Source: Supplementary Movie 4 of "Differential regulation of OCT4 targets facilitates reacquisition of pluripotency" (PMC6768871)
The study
The authors let mouse induced pluripotent stem cells differentiate for set times by withdrawing 2i/LIF in N2B27 medium, then re-seed them as single cells in serum/LIF, with or without doxycycline, which switches on Oct4, Sox2, Klf4 and c-Myc transgenes. They test which cells can return to pluripotency.

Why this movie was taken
It follows lineages from cells differentiated for 48 h and re-seeded at very low density on mouse embryonic fibroblast feeders in serum/LIF without doxycycline. Red is constitutive nuclear RFP, marking the re-seeded cells and their descendants. Green is a Nanog::GFP reporter in the live frames; the frame labelled 'staining' shows NANOG antibody staining (green). The view is a 5 × 5 grid of connected fields, 20× objective. Live frames are listed at 0, 12, 24, 36, 48, 72 and 96 h, then again at 96 h after staining; time is printed. Live imaging began about 6 h after seeding. Some frames may be repeats. No scale bar is given.

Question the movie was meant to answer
What do the re-seeded cells and their descendants do over 96 h, and do any show Nanog signal, when and where?

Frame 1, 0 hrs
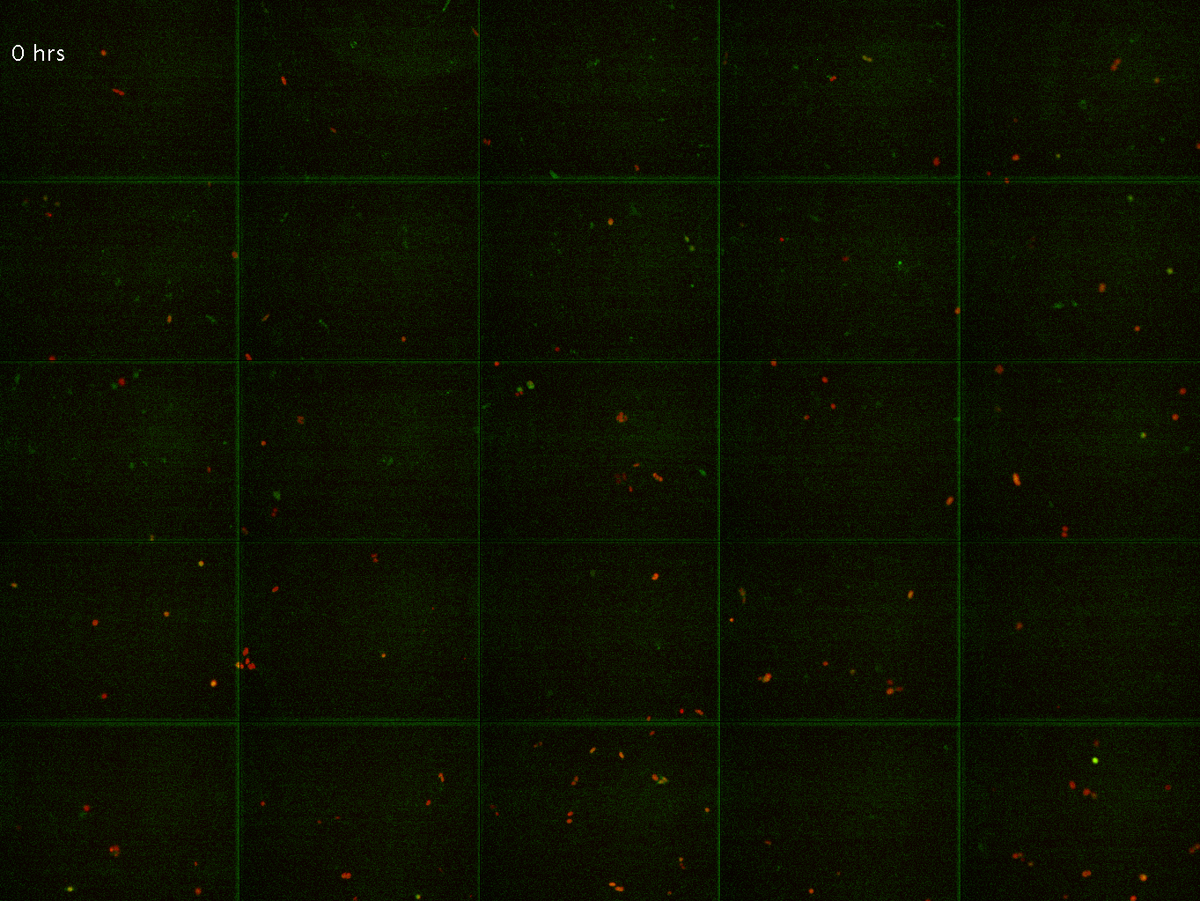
These are mouse iPS-derived cells caught after leaving naive pluripotency. In 2i/LIF, MEK and GSK3 inhibition together with LIF-STAT3 signalling sustain a self-reinforcing Oct4, Sox2, Nanog and Klf network. From other work, withdrawing them lets FGF-ERK signalling rise and Nanog fall within a day or so, and by 48 h most cells have lost the ability to return. Here such cells have been placed as singles on growth-arrested feeders, which supply attachment and survival signals, in serum/LIF. Without doxycycline the reprogramming transgenes stay off, so any return must come from the cells' own network. Nuclear RFP traces each lineage, and Nanog::GFP would report reactivation or retention of the locus.

About 6 h after seeding, the cells have settled as sparse RFP-positive nuclei, mostly single, with some pairs and small groups that could be early divisions, incomplete dissociation or chance neighbours. No colonies exist yet. Nanog::GFP is weak to undetectable in most of them. After brightening, some RFP nuclei also carry signal in the GFP channel, which could be stable GFP left over from the earlier state, a few cells still expressing Nanog, or autofluorescence. GFP-channel spots lacking RFP are probably autofluorescent feeders or debris. The population therefore starts largely Nanog-low, though not provably Nanog-negative.

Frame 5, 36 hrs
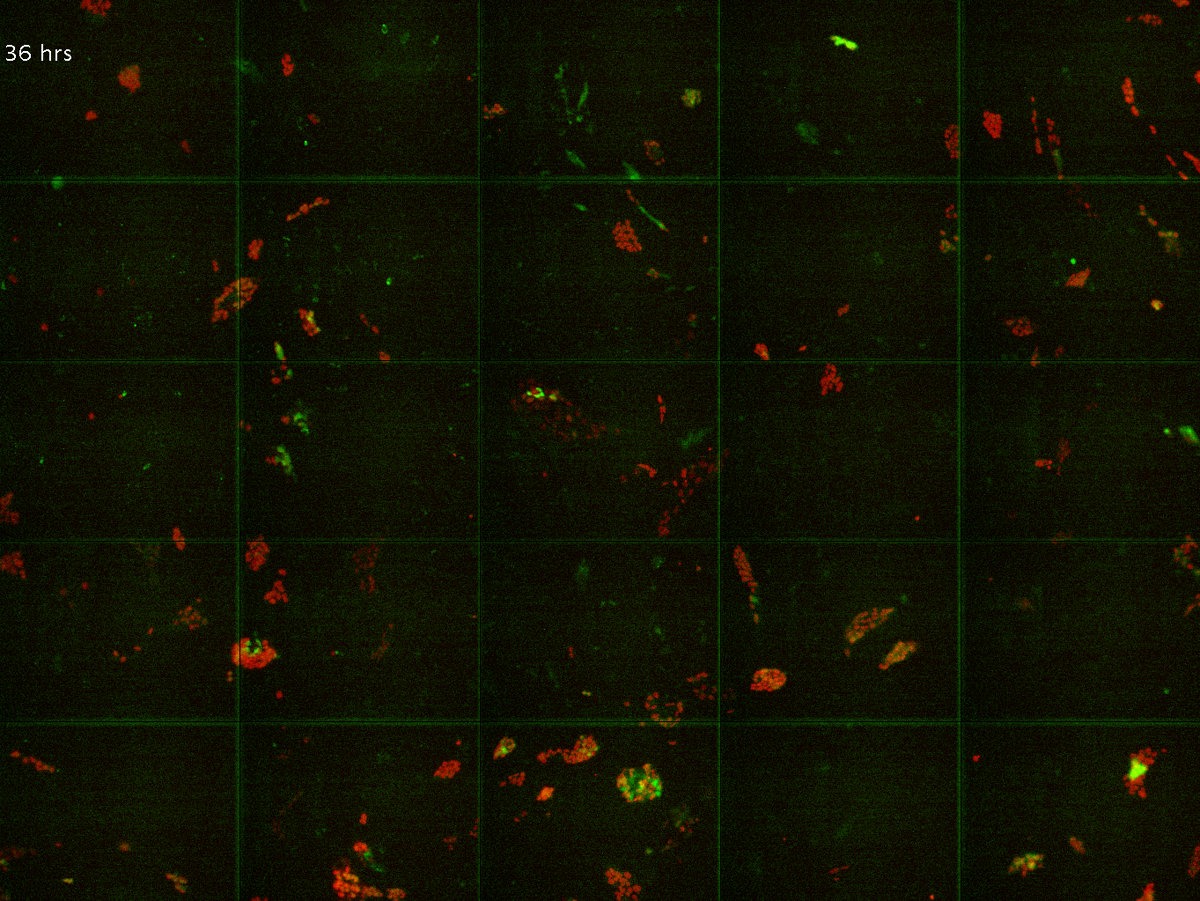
The surviving cells have proliferated locally, turning sparse nuclei into clusters of several to dozens of RFP-positive cells and raising the RFP-labelled area about sixfold. Some clones are compact, as cohesive epithelial-like cells would be; others are loose or strung in lines, probably more motile and less adhesive. One large cluster lies where a small group sat at the start, so it need not be clonal.

Most clusters remain Nanog::GFP-low, but a few switch it up. A compact clone at the top stays faint to 24 h, then brightens more than threefold per cell by 36 h while still growing. GFP-bright cells also appear inside a loose central clone that was nearly dark from 12 to 24 h, although GFP-positive cells sat there at 0 h. Division only dilutes inherited GFP, so both must be making more: Nanog rising from a low state, though perhaps not one that had fully left pluripotency. The lower-right cluster instead keeps bright cells continuously from a bright founder at 0 h, touching RFP-only neighbours by 12 h, which favours retention. The rounded mosaic colony, signal-bearing since 0 h, mixes GFP-bright and RFP-only cells.

GFP patches lacking RFP, conspicuous only after 24 h, could be autofluorescent feeders, debris or RFP-silenced descendants.

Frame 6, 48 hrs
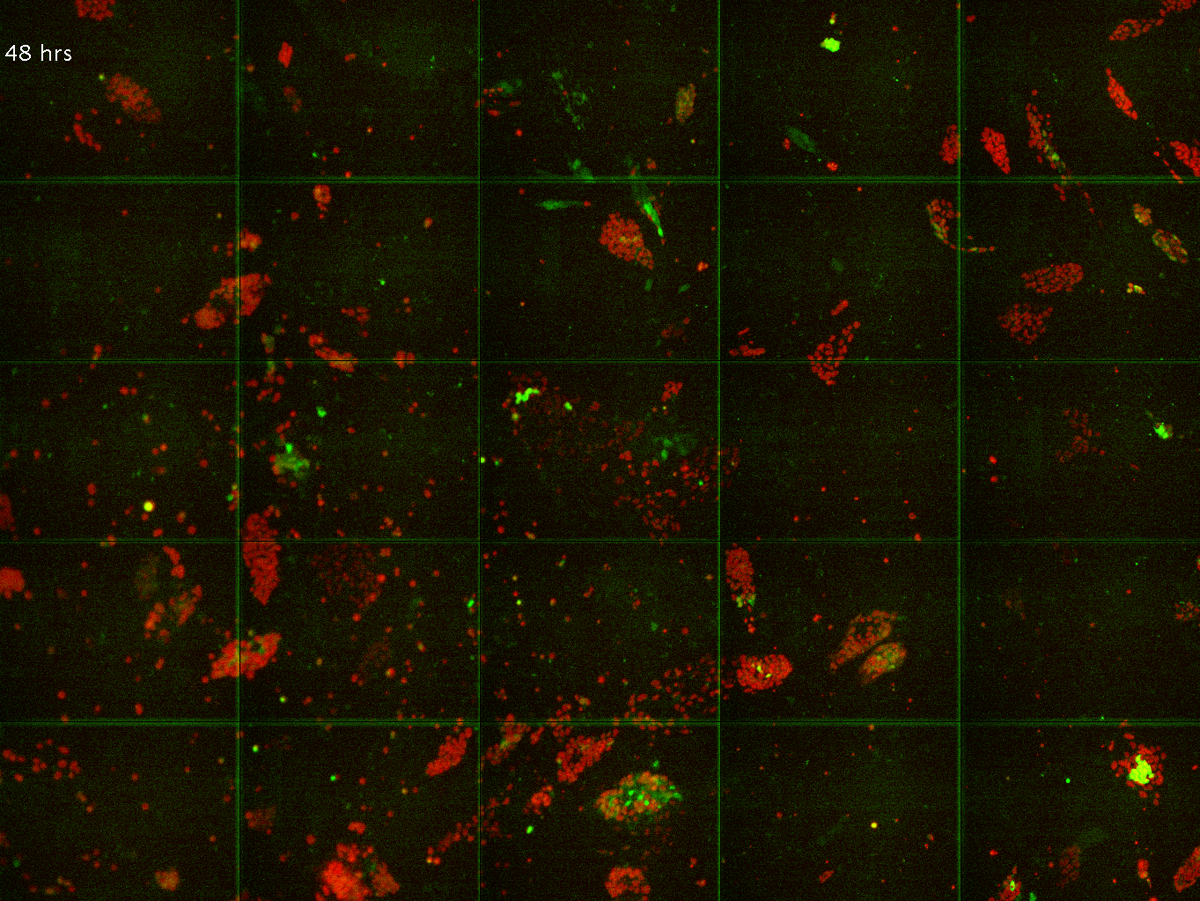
The clones keep proliferating and diverge further in form. Compact RFP colonies enlarge as cohesive sheets, while two loose clones in the middle of the grid spread into wide fields of dim, separated nuclei, as expected of flatter, more motile, probably differentiating cells.

Many isolated, rounded RFP-positive cells now dot ground that was nearly empty 12 h earlier, especially in the left and lower-central fields. Division in place cannot easily explain so many, so they were probably shed from colonies and resettled; some may be dying. This weakens lineage assignment, since a later cluster could start from a drifter.

Nanog::GFP does not keep pace with growth: the strongly positive share of RFP area falls from about 14% to 8%. The mosaic colony is larger but still mosaic. Small colonies near it lose most of their signal and one at lower left keeps only weak patches, consistent with falling Nanog and dilution of GFP; a neighbouring pair keeps moderate GFP. Yet the top clone stays bright, the central and lower-right patches enlarge, and a strung-out clone at upper right shows its first few GFP-positive cells. Outgrowth alone therefore does not restore Nanog; a minority of cells raise or sustain it. Spindle-shaped GFP-channel cells lacking RFP may be autofluorescent feeders.

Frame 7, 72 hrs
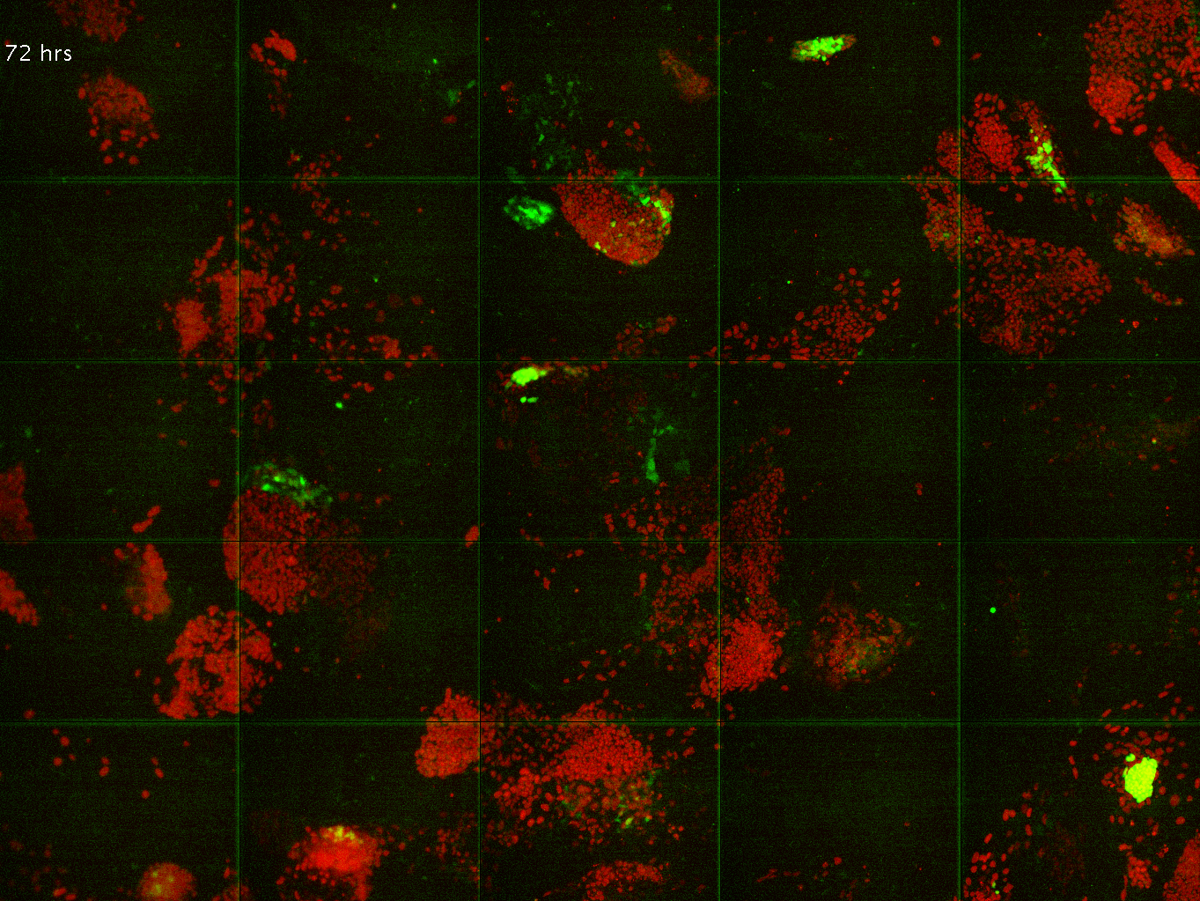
Nanog states are now separating: most lineages expand without Nanog, while a few sustain or raise it as they divide. RFP-labelled area roughly doubles and many colonies have merged, in places ringed by scattered, flatter-looking nuclei, probably cells differentiating at the margins.

The mosaic colony has lost nearly all its Nanog::GFP while growing into its neighbours, and the moderate pair has faded, so neither had a stable Nanog-high state. By contrast, compact bright patches at the top, centre and lower right enlarge, the last surrounded by RFP-only cells. The upper-right strung clone, almost dark until a few cells lit at 48 h, now carries a long bright GFP streak. GFP rising with growth implies continued transcription, probably through a self-reinforcing network supported by LIF. A bottom-edge colony whose faint 36 h signal had vanished at 48 h now has a bright cap over RFP-positive nuclei, a candidate reactivation, though overlying cells could mimic it. Spots also appear in the bottom-left colony.

Rounded isolated cells have about halved, mainly in the left and lower-central fields, so many were probably dying or loosely attached rather than resettled. GFP-channel cells lacking RFP have expanded, one group into a compact mass; growth-arrested feeders should not do that unless they gather, so RFP-silenced descendants remain possible.

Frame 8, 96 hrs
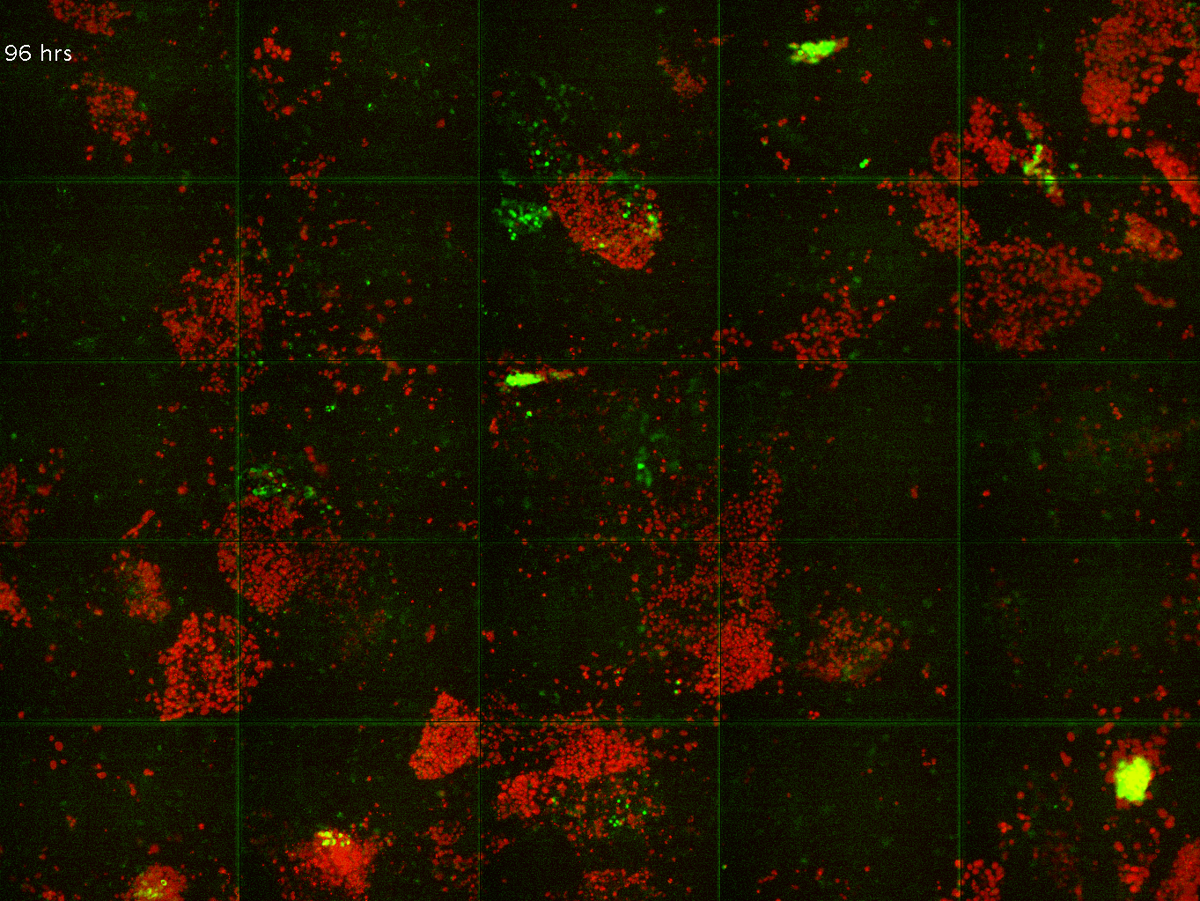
The expansion seen up to 72 h has stalled: total RFP-labelled area is essentially unchanged. Most RFP-positive colonies keep their outlines or shrink slightly, and their sheets open into separate, rounder nuclei, while rounded RFP-positive cells more than double on the ground between them. Cohesion is probably failing and cells are being shed or dying. The GFP-channel cells lacking RFP break into round spots over the same interval, so stress is not confined to RFP-positive lineages. Its cause is not visible: exhausted medium, phototoxicity or handling would fit. The sister culture with transgenes on keeps expanding over this interval, so a well-specific problem or a missing transgene-driven growth advantage is also possible.

Nanog::GFP nonetheless persists in the compact bright patches at the top, centre and lower right. They stay cohesive but barely enlarge, consistent with a maintained Nanog state, although stable GFP could outlast transcription. The streak in the upper-right cluster fragments and dims, but keeps bright cells. The bottom-edge cap draws into about ten discrete cells that are brighter than before, and the spots in the bottom-left colony strengthen over RFP-positive cells. Both fit late Nanog expression, though rounding or autofluorescent dying cells could also concentrate the signal; NANOG staining can help distinguish these.

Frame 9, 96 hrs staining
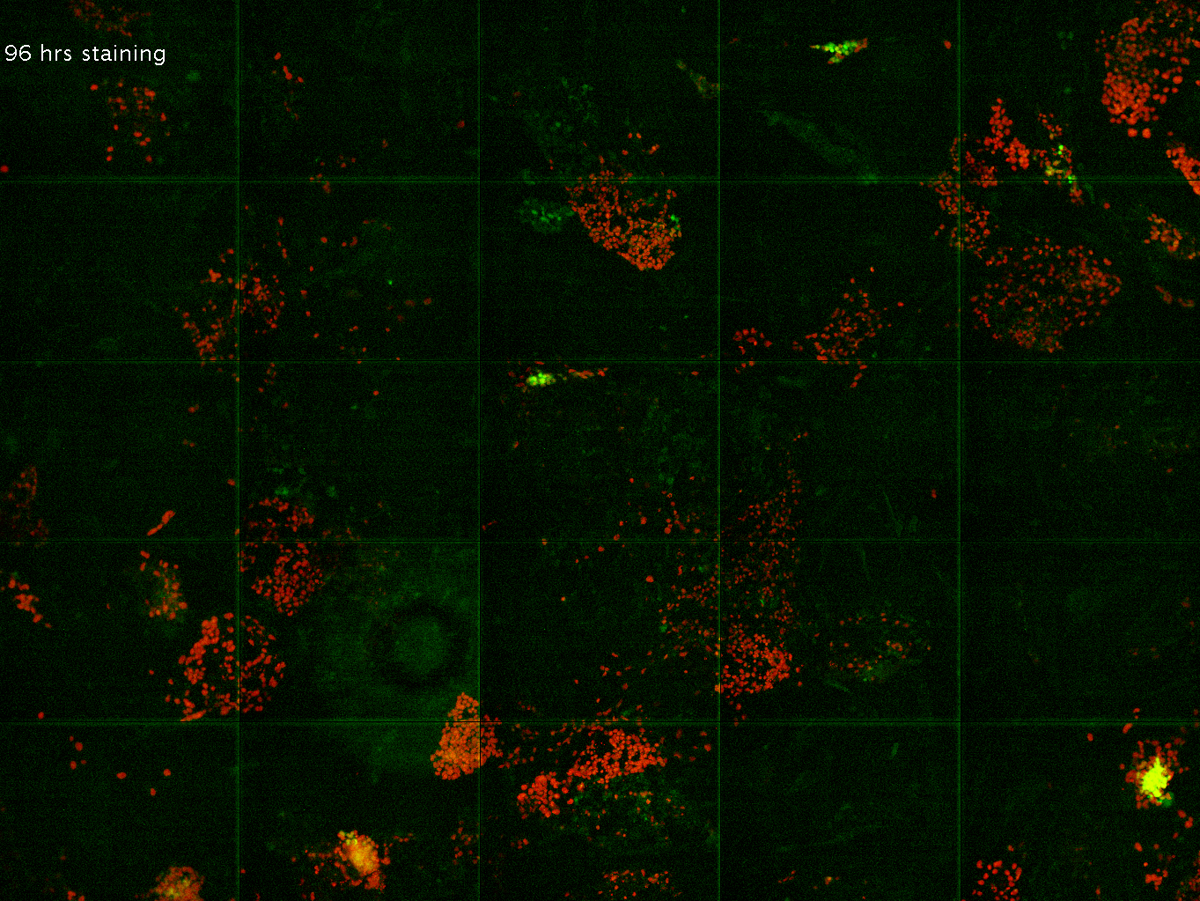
The culture has now been fixed and stained, so this interval shows no new behaviour. It tests which cells hold NANOG protein. The compact Nanog::GFP-high patches at the top, centre and lower right all stain, the top and centre ones over about half their former bright area, and part of the upper-right streak stains too. Most large RFP-positive colonies show little or no signal. This supports a maintained Nanog state in a few lineages and Nanog-negative expansion in the rest, provided residual GFP is not contributing to the signal. The GFP-channel masses lacking RFP lose most of theirs, so they hold little NANOG.

Two bottom-edge colonies, including the one with the GFP-bright cap, show weaker, more diffuse signal across their RFP-positive cells; in the capped colony it reaches well beyond the cap. That could be low NANOG that the reporter missed, a class the authors' movie descriptions list for the sister culture with transgenes on, or antibody background in thick colonies. The wedge-shaped colony above them is similar but sits beside a diffuse glow, so it is less convincing. Bright GFP-channel spots in the lower-central cluster have gone, favouring dying or autofluorescent cells.

Many scattered cells are missing and RFP-labelled area is about halved, probably because washing removed weakly attached cells, so absence here is not differentiation or death.

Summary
Serum/LIF supports naive pluripotency in cells whose Oct4-Sox2-Nanog network still runs, but cells that have dismantled it can keep dividing in another state. With the transgenes off, each lineage depends on its own network. At 0 h the re-seeded cells are sparse RFP-positive nuclei, mostly with little Nanog::GFP. By 36 h survivors have formed clusters, some compact and some loose, and a few carry patchy Nanog::GFP; the top and central clones brighten sharply between 24 and 36 h from a low level. By 72 h most have become large, often merged, Nanog-low colonies. The mosaic colony at the bottom centre has lost nearly all its reporter signal, while compact bright patches at the top, centre and lower right have grown and an upper-right streak has lit up. By 96 h expansion has stalled, colonies loosen and rounded cells scatter, for reasons the movie does not show, yet the bright patches remain. After staining, NANOG signal marks these patches strongly, part of the streak, and most large colonies little or not at all. Proliferation and Nanog expression are therefore separable.

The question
The movie answers this largely. Most surviving lineages proliferate without appreciable Nanog signal (36–96 h). Mosaic or faint colonies lose it between 36 and 72 h. A minority keep or gain it: the lower-right patch is bright from 0 h, whereas the top and central patches rise between 24 and 36 h and the upper-right streak between 48 and 72 h; all four retain stained cells at 96 h. A bottom-edge colony dark at 48 h gains a GFP-bright cap by 72 h and stains beyond it, though weakly; its bottom-left neighbour is similar. The rises show renewed reporter synthesis from a low state. They do not prove that those cells had fully left pluripotency, because faint GFP at 0 h, 6–24 h intervals, merging and drifting cells leave ancestry uncertain, and residual GFP may add to the staining. Patch counts therefore cannot give a reversion frequency.

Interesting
1. The lasting patches have different histories. The lower-right one contains bright cells throughout and probably never fully exited, while the top, central and upper-right lineages brighten after a low phase, which may be true return or recovery of partly exited cells. Confidence in the rises is good, in the founders' state moderate. Sort GFP-high and GFP-negative cells before seeding and image every 15–30 min.

2. RFP-positive, GFP-low cells touch the lower-right patch from 12 h and later surround it. Nanog-high cells may shed differentiating daughters at their edge, or unrelated cells may have gathered there. The association is clear, its origin uncertain. Multicolour barcoding with dense tracking would distinguish these.

3. Nanog-high patches stay smaller than most Nanog-low colonies, and the mosaic colony dims as it expands. Nanog-high cells may divide more slowly, pack more densely or convert to Nanog-low cells. Confidence is low without cell counts. Measure division and death per lineage, using a destabilised Nanog reporter.

